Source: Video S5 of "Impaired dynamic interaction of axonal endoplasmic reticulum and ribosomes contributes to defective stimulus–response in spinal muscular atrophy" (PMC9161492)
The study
The authors culture spinal motoneurons from embryos of a mouse model of spinal muscular atrophy, a disease caused by loss of SMN protein, and study the endoplasmic reticulum (ER), actin and ribosomes in the axon's growth cone.

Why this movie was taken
It is the control-genotype recording (Smn+/+;SMN2tgtg: normal mouse Smn plus a human SMN2 transgene) of a pair; the other shows Smn-deficient neurons. The living neuron was cultured for 6 days and filmed at 37 °C in Tyrode's solution with 5 ng/ml BDNF. The ER is marked by lentiviral mCherry-KDEL (mCherry-ER) and F-actin by the dye SiR-Actin. The single panel shows two colours, red and cyan, with overlap looking whitish; the paper does not say which colour is which (red for mCherry-ER and cyan for actin is likely but unconfirmed). Epifluorescence, 60× objective, stated interval 2 s; printed clock 0 to 301 s. No scale bar is visible.

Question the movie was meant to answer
How do the ER and F-actin behave over time in the filopodia of a control growth cone, and are their movements related?

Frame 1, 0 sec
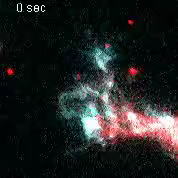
This is the tip of a spinal motoneuron's axon, where a growth cone explores its surroundings and prepares to build a synapse. In growth cones generally, actin filaments polymerise at the membrane of filopodia and lamellipodia and are carried rearward by myosin, while microtubules support the core and bring in ER. The ER stores calcium and makes membrane and secreted proteins; its fine tubules can also enter the actin-rich periphery, through microtubules, motors or links to actin. The movie asks whether ER enters and leaves filopodia in step with F-actin when SMN is present, as the baseline for the Smn-deficient neurons.

At the start, the cone is already polarised this way. The signal that dominates the axon shaft and central domain is probably mCherry-ER, and the one enriched at the edge is probably SiR-Actin, a distribution that supports the likely assignment. F-actin is concentrated in a dense patch at the end of the shaft and in a faint curved veil beyond it. A long, thin protrusion leaves the central domain and ends in an actin-rich tip. Along its proximal part the two signals overlap in patches, so some ER probably already occupies it, although epifluorescence blur cannot show contact. One frame cannot reveal movement.

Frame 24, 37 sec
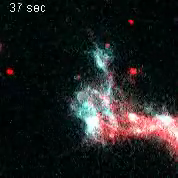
The growth cone is drawing in one side of its periphery while the rest holds its position. The curved F-actin veil beyond the end of the shaft moves steadily inward, losing nearly half its area by 37 s, and the dim space it enclosed narrows. Late in the interval, from about 31 s, F-actin becomes denser between the veil and the bright terminal patch. Myosin-driven rearward flow outpacing polymerisation at the edge would gather actin this way, but new assembly beside the patch, or a ruffle folding back and overlapping itself in this epifluorescence view, could also explain the gain.

The veil carries weaker ER-marker signal as well, and its ER and actin margins retreat together. ER tubules in the veil may be swept in with the actin, although spill from the actin dye, or a change in local thickness, would also make the two signals match. The main ER in the shaft and central domain does not shift. The long protrusion keeps its length and its tip stays in place, probably because it is adherent. Its shaft contains both signals without a gap, and from about 13 s a thin oblique strand, also mixed, joins it to the main ER.

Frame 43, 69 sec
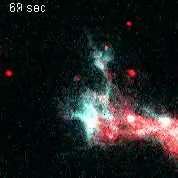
The retracting side of the growth cone now changes behaviour: its actin compacts into one dense mass and begins to send out a projection. F-actin fills the dim gap behind the former veil by about 52 s and merges with the terminal patch. A short, pointed actin spur stands out from the mass from about 42 s, is strongest near 65 s and is still present at 69 s, with a faint actin haze spreading beyond it. Local polymerisation and bundling, the way filopodia commonly start, probably make the spur, though a ruffle gathering into a ridge could look similar.

The bulk ER still stops behind the dense actin, but the spur is not free of ER-marker signal: a weaker amount accompanies its actin. ER may therefore enter with the actin rather than after it, although spill from the actin dye cannot be excluded at this brightness. In the long protrusion, actin at the tip rearranges into a looser, forked shape while the shaft stays anchored. The oblique ER-bearing strand persists, and a thin mixed-signal process extends beyond the tip. The ER-like spot midway along the shaft keeps a fixed position relative to the outlying spots, so it is more likely a particle on the substrate than a tubule.

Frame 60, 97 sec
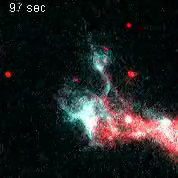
The growth cone has switched this side from drawing in to spreading out: the spur lengthens into an oblique actin rib, and a thin F-actin veil fans out beside it. The veil is clearest with a curved margin at about 79 to 87 s, and the rib still reaches outward at 97 s. The dense actin mass at its root stays largely in place, so polymerisation at the edge now probably outpaces rearward flow, with the rib acting as a bundled support. This favours a growing projection over a ruffle merely gathering into a ridge.

Faint ER-marker signal spreads with the rib and veil while the bulk ER remains behind the dense actin. Fine ER may thus extend together with the actin, though dye spill and added thickness would look alike. At the base of the long protrusion, ER-like patches resolve from about 85 s into a thin, curved strand, while actin in the shaft above condenses into a short segment. Actin at this base has dimmed more than the ER marker since about 66 s, so loss of overlapping actin probably unmasks the strand more than a tubule extends. The separate oblique strand keeps its place and brightness.

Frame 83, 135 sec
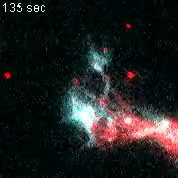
The growth cone keeps this side active by replacing protrusions rather than holding one. The oblique actin rib loses definition by about 110 s, while the veil shifts toward the side facing the long protrusion, forming a faint curved arm at 110 to 115 s. It then becomes a broader haze, and by 135 s a short actin streak rises from the persistent dense mass. From about 131 s a second thin process also begins to show between this side and the long protrusion's tip, carrying both signals. At the mass's opposite end a thin process becomes distinct, partly because the dense actin draws away and leaves it exposed. The mass is probably a site of repeated polymerisation and bundling, with rearward flow or disassembly removing older structures.

At the long protrusion's base, the ER-like strand narrows and straightens toward the shaft at 110 s, then is replaced by a diffuse patch. A tubule may have shifted there, but focus drift could mimic this. The oblique strand stays steady beside it, so ER keeps a connection to the protrusion. Actin in the shaft thins slightly while the tip stays anchored. The bulk ER does not advance, even as mixed signal continues to follow the peripheral actin.

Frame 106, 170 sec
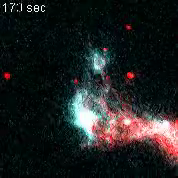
The growth cone consolidates its active side while a second thin process bridges toward the long protrusion's tip. Loose veil actin gathers into a denser arm that stays continuous with the terminal mass: the short streak broadens by about 154 s into a curved band facing the long protrusion, then its outer margin draws inward while the mass brightens. The process at the mass's opposite end becomes shorter and thicker. Rearward flow and myosin-driven bundling probably compact the actin, with some assembly continuing at the arm's end; a ruffle folding over could also brighten it. The second process is clearest at about 138 to 165 s and carries ER-marker and actin signal together. It could be a filopodium containing ER, or the edge of a thin membrane sheet.

The middle of the long protrusion's shaft loses about 40% of its actin signal by 173 s, while its ER-marker signal changes little. ER can evidently remain as actin thins, unless a focus change affects the two differently. The oblique strand also weakens but remains. The tip stays in place, its actin rearranging into a small ring, which suggests an adhesion that does not need a dense shaft bundle. The bulk ER still stops behind the actin mass.

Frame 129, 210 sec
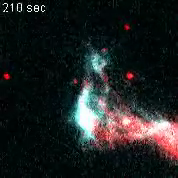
The growth cone turns its loose actin arm into a tighter bundle with ER-rich signal at its end. Up to 210 s the arm's broad outer margin draws inward while its far end sharpens and gains F-actin, especially from about 191 s, leaving a narrow rod rooted in the dense mass. Myosin contraction and crosslinking probably zip the veil's filaments together, with some assembly at the end, since it reaches only slightly farther.

From about 192 to 197 s ER-marker signal rises at the arm's end together with actin and persists to 210 s, with a higher ER share there than along the rest of the arm. Dye spill alone would not make the end richer in ER than the denser actin behind it. A tubule may have followed the bundle, but no strand can be traced back through the saturated mass, and a particle carried there is also possible.

The long protrusion keeps mixed signal from base to tip. Its middle remains poor in actin while the ER marker holds, and actin near its base begins to recover. The oblique strand is weaker than in the first two minutes but still present, so ER continues to link the protrusion with the central domain.

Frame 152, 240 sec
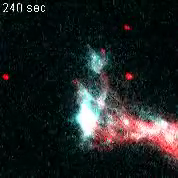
The growth cone pulls the dense actin of its arm back into the root while a thinner, ER-bearing point remains and lengthens. The arm's bright F-actin shortens steeply up to about 225 s, probably by contraction and disassembly. Its ER-rich end is not lost: from about 225 s a thin point carrying both signals extends from it toward a stationary outlying spot and reaches it by about 235 to 240 s. ER-marker and actin signal in this point rise together, consistent with ER advancing along with the protrusion, although added thickness would raise both as well.

At the base of the long protrusion, F-actin and ER-marker signal also strengthen from about 223 s, building a second bright peak beside the mass. The shaft's ER-like segment brightens modestly at 236 to 248 s, together with its actin. Since ER-like signal occupied the shaft throughout, this is reinforcement or better focus rather than a first entry. The oblique strand recovers as well, from its faintest at about 218 s, along the same path as before, so a persistent tubule returning into focus or gaining content fits better than new extension. The protrusion's actin tip barely changes.

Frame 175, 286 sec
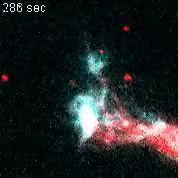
The growth cone abruptly swaps its pointed process for a rounded actin veil, while the ER strand to its long protrusion persists. The point keeps both ER-marker and actin signal until about 261 s, then loses most of both by 266 to 271 s. By about 273 s a curved F-actin margin takes its place, probably through disassembly or withdrawal of the bundle followed by branched assembly. ER in the point, if present, left with the actin rather than outlasting it. The new veil carries less ER-marker signal for its actin than the veil at the start did, so the two signals do not always keep the same proportion. The outlying spot stays behind and is not carried by the process.

The oblique strand runs from the main ER to the protrusion's shaft along its earlier path. It is strongest at about 253 to 258 s, dims a little and remains at 286 s, with a parallel, weaker actin signal. This fits a lasting ER-containing process with variable content or focus better than repeated probing and withdrawal. Actin at the protrusion's base stays dense and its tip stays in place, so the protrusion is stable while the neighbouring side remodels within seconds.

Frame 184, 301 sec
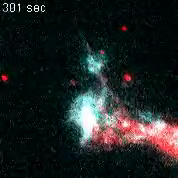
The growth cone ends the recording with its remodelling slowed: the rounded F-actin veil keeps nearly the same extent to 301 s while the brightest part of the dense core shrinks slightly. Edge assembly and rearward removal of actin may be close to balance here, with some actin leaving the compact mass, though slight defocus could also lower the core's brightness.

The oblique ER-like strand stays in place between the main ER and the long protrusion, with only small changes in brightness. A thin mixed-signal process is still visible beyond the protrusion's actin tip; it varies in brightness but does not clearly extend. Both fit lasting structures near the detection limit rather than newly formed ones.

Over the whole movie, ER-like signal occupies the long protrusion continuously while actin there thins and recovers. On the active side, ER-marker and actin margins advance and retreat together, but their proportions change, and the bulk ER hardly moves. This supports related movement in the periphery without showing which one drives the other, or how much of the match comes from dye spill or local thickness.

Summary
The growth cone keeps its microtubule- and ER-rich core fairly stable (microtubules are inferred, not labelled) while continually rebuilding its actin-rich edge. Assuming the likely marker assignment, mCherry-ER fills the axon shaft and central domain throughout, and F-actin dominates the periphery, where weaker ER-marker signal accompanies it.

At 0 s, a curved F-actin veil lies beyond a dense terminal patch. The veil loses about half its area by 37 to 49 s, and the compacting patch grows a spur from about 42 s. Spreading follows at 79 to 97 s, then a broad arm by 154 to 173 s, which tightens into a rod by 210 s. A second thin process toward the long protrusion's tip is clearest at 138 to 165 s. The rod's dense actin withdraws by 225 s, a thin point reaches outward from about 225 to 261 s, and a rounded veil replaces it from about 273 s. Meanwhile the area of very dense actin in the mass roughly doubles, before shrinking slightly at the end. Polymerisation, rearward flow and myosin contraction probably alternate in dominance here.

The long protrusion behaves differently. Its tip stays anchored and its shaft keeps mixed signal throughout, while shaft actin thins around 154 to 173 s and later partly recovers. A thin oblique strand with both signals links it to the main ER from about 13 s to the end, faintest near 218 s and strongest at 253 to 258 s.

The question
The movie answers this partly: peripheral ER-marker and F-actin signals tend to move together, while the bulk ER stays put. The outer margins of the two signals retreat and advance together in the veil and spur, with the best match at no delay. At the arm's end both signals rise at about 197 s, extend together toward the outlying spot and disappear together at 261 to 271 s. Dye spill or changing thickness could create some of this agreement, but spill in a fixed ratio is not the whole explanation: the early veil has nearly twice the ER-marker signal of the late veil at equal actin brightness, the arm's end is richer in ER than the arm, and shaft actin falls by about 40% while its ER-marker signal barely changes. The last two cases also show that the coupling is not strict.

The paper's ER-only control recording shows ER entering and leaving filopodia within tens of seconds, so ER there is plausible. In the paired Smn-deficient recording, peripheral actin of similar brightness carries about a third as much ER-marker signal, but one cell of each and possibly different display settings prove nothing about genotype. The colour assignment is unconfirmed, and driving in either direction is untested. Separate raw channels, a spill control and kymographs along each filopodium would be needed.

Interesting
The dense terminal actin mass repeatedly gives rise to spurs, arms and veils (69, 173 and 301 s) while becoming denser. It may be a lasting nucleation and contraction site; I am moderately confident. Imaging Arp2/3, formins and myosin II, then inhibiting each one, would test this.

The long protrusion's actin tip holds its position relative to the outlying spots, which all drift together and so probably mark the substrate, even while its shaft actin is faint at 173 s. This suggests an adhesion that does not need a dense shaft bundle. A similar fixed spot lies midway along the shaft and should not be counted as ER. The lasting oblique strand could keep ER, and perhaps calcium stores, available to this stable protrusion: in Xenopus spinal growth cones, filopodial calcium transients need the ER calcium sensor STIM1 (PMC3907062). I am fairly sure of the stable positions but unsure of cause and function. TIRF imaging of paxillin or integrin, laser cutting of the strand and calcium imaging could test these ideas.

Two bright mixed-signal foci in the distal shaft also stay in place from 0 to 301 s relative to the substrate. They could be stable ER–actin domains, adhesion sites, future branch or presynaptic sites, or simply thicker regions. Confidence in their biological meaning is low. A cytosolic volume marker, super-resolution imaging, presynaptic labels and longer recordings would distinguish these.

